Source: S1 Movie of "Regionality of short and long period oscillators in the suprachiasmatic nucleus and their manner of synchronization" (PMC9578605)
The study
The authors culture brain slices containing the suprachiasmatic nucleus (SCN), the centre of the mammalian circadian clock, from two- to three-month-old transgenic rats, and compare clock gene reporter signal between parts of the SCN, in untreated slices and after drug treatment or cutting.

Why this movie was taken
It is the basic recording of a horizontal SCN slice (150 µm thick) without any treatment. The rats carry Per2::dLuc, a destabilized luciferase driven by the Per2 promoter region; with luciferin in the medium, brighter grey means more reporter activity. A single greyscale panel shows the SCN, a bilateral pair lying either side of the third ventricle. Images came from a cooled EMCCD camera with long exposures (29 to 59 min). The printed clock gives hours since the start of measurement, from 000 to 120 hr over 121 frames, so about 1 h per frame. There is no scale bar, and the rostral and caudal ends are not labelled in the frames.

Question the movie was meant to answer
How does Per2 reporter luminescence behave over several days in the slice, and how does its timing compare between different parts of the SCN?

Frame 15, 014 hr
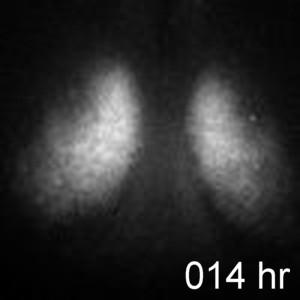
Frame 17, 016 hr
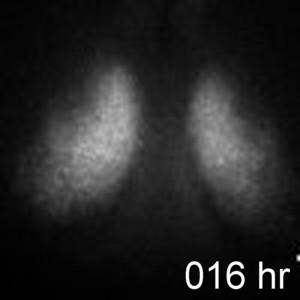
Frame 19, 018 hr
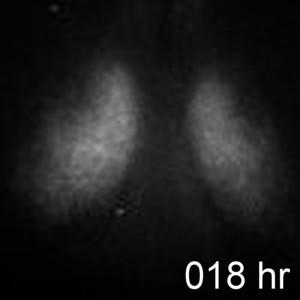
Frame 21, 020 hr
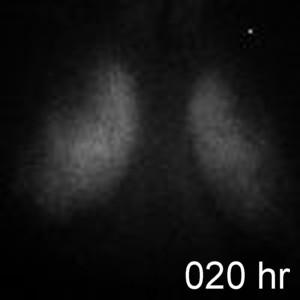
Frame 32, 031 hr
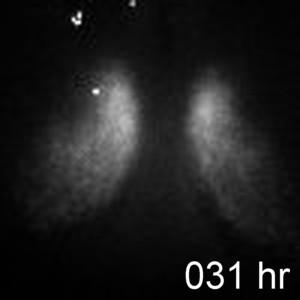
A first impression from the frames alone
Lag between the ends more than doubles over five untreated cycles, mostly in the first three. Seen: peak lag goes from about 1.5-2 h to 3-3.5, about 4, about 4 and 4.5-5 h. Trough lag goes from about 2.5-3 h to 4-5 h. Inference: the adult regions may be compressed in phase at explant and relax to a wider coupled spread, or far cells may have a slightly longer period (about 24.9 against 24.4 h from the second peak) that coupling only partly restrains. If so, the untreated slice already shows a weak form of regional separation. The first cycle may be affected by slicing and luciferin entry, and the dim far end limits timing to about an hour.

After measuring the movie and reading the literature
Clock lag across untreated brain slice roughly doubles
In one untreated slice of the rat brain's clock centre, in both the left and right nucleus, the end that peaks first pulled further ahead of the other end over five days, roughly doubling a lag of about 2 to 3 hours, with most of the change in the first three days.

The suprachiasmatic nucleus keeps one daily rhythm although its parts, when separated, run at different speeds. In this untreated rat slice the end beside the midline (caudal, by the paper's orientation) peaks first and the splayed rostro-lateral end last. The first reader said that the lag more than doubles over five cycles. It widens in 2 of 2 nuclei of this one slice. There is no untreated replicate movie, so nothing here shows how common it is.

Raw peak lags go from 1.7 to 4.8 h and from 1.4 to 4.5 h, as the reader said. Part of this is a measuring artefact: with the real falling baselines, a constant 3.5 h lag gives about 1.5 h of false growth in raw peaks but only about 0.4 h by demodulation. By that better measure the lag goes from 3.0 to 4.7 h and from 2.3 to 4.0 h between hours 36 and 84. The fair statement is that the lag roughly doubles. Drift, clipping, stray light and repeated frames do not explain it.

The reader's 'mostly in the first three cycles' is favoured: the demodulated lag is flat from 72 to 84 h on both sides, like a synthetic plateau and unlike a synthetic steady rise. Ratio-detrended peaks disagree, still rising at cycle 5, so this is not settled.

From 24 h the near end fits 24.2-24.5 h and the far end 25.0-25.2 h. The forskolin movie has the same geometry, stronger: the lag reaches about 12 h. I favour fast caudal and slow rostral regions imperfectly held together by coupling. That cause is inferred; no manipulation in this movie tests it, and a plateau would also fit relaxation from a spread compressed at explant.

The paper has most of this. Fig 1E draws the widening, vehicle phase spread in Fig 3D roughly doubles, S2B shows fast caudal patches in several vehicle slices, and the Discussion states that there was desynchrony without forskolin. Its Results sentence that vehicle differences 'were maintained' sits badly with Fig 3D. Against my reading, its six vehicle slices show no mean period difference between halves, and the authors say such regions vary widely, so this slice may be one of the looser ones.

Outside the paper, a mouse study says a shell-core phase difference typically appears over time in culture; an earlier one found differences largely maintained over three cycles. What remains new is the lag by cycle in one slice.

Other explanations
1. Relaxation from a spread compressed in the animal or by slicing to a wider locked spread, needing no intrinsic period difference. For: lag flat 72-84 h in 2 of 2 nuclei; a synthetic plateau at 70 h matches the shape (left real 2.97, 3.50, 4.23, 4.73, 4.70; synthetic 3.10, 3.72, 4.26, 4.63, 4.62). Against: ratio-detrended peaks still rise at cycle 5, and the paper shows real period differences once regions are cut apart. As the sole cause, 20%; the locked-plateau shape itself is compatible with the best explanation.
2. Baseline decay, slicing and luciferin entry. For: a constant lag gives false growth of about 0.4 h (demodulation) to 1.5 h (raw peaks). Against: real growth is 1.6 h by demodulation. It inflates the raw numbers; about 5% as the whole cause.
3. Stray light or clipping. For: subtracting ventricle haze raises every lag, and at 0.8 strength the first cycles become disordered. Against: a constant 10% bleed lowers the lag and adds no more growth than baseline alone; clipping is limited to the brightest cycle. About 3%.
4. Tissue drift. Against: shifts about 2 px or less, coherent maps. About 2%.

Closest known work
Nearest: PMC9578605 (source, opened): same tissue, gradient and cause, with desynchrony in vehicle slices acknowledged. Left over: the end-to-end lag by cycle and its time course in one slice.
PMC6867713 (eLife 2019, passages opened): 'the shell-core phase difference that typically manifests in L12 slices over time in vitro', reduced when shell and core periods are equalized. Same: a regional phase gap that develops over cycles in untreated culture, tied to period difference. Differs: mouse PER2::LUC, shell-core axis.
PMC3017566 (Evans 2011, passages opened): mouse regional phase differences 'largely maintained across the first three cycles in vitro', with changes in the central SCN, and not related to period. Partly opposed.
PMC3162606 (Fukuda 2011, passages opened): rat Per2 phase wave, about 5 h maximum difference, stable fluctuation pattern; no widening in the passages read.
PMC5557852 (2017, passages opened): horizontal mouse slices after long or short days; no lag growth in the passages read.
PMC4759822 (2016, search abstract only): phase wave not unique in early postnatal SCN.

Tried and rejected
Background subtraction, ratio and difference detrending, clipping and bleed simulations, ventricle-haze subtraction, block and frame-noise bootstraps, and cosine fits with and without day 1 did not remove the widening. Measurements that failed or went against it: cosine fits including day 1 give a smaller near-far period gap (25.01 to 25.39 left, 25.04 to 25.75 right); strong haze subtraction makes the first-cycle lag larger than the second, so no early rise there; the log-cosine fit with quadratic phase is unstable to its window and, over 24-108 h, has the lag falling at the last cycle (left 5.0 to 3.9, right 4.3 to 2.9), so I do not use it. Ratio detrending misreads clipped first cycles (a true 3.5 h reads 6.1) and uses padded data within 12 h of the ends. The mid-region lag on the right barely grows after cycle 2 (2.0, 2.9, 2.5, 2.7 h). Missing and not possible here: untreated replicates, longer recording, cut or photoperiod controls.

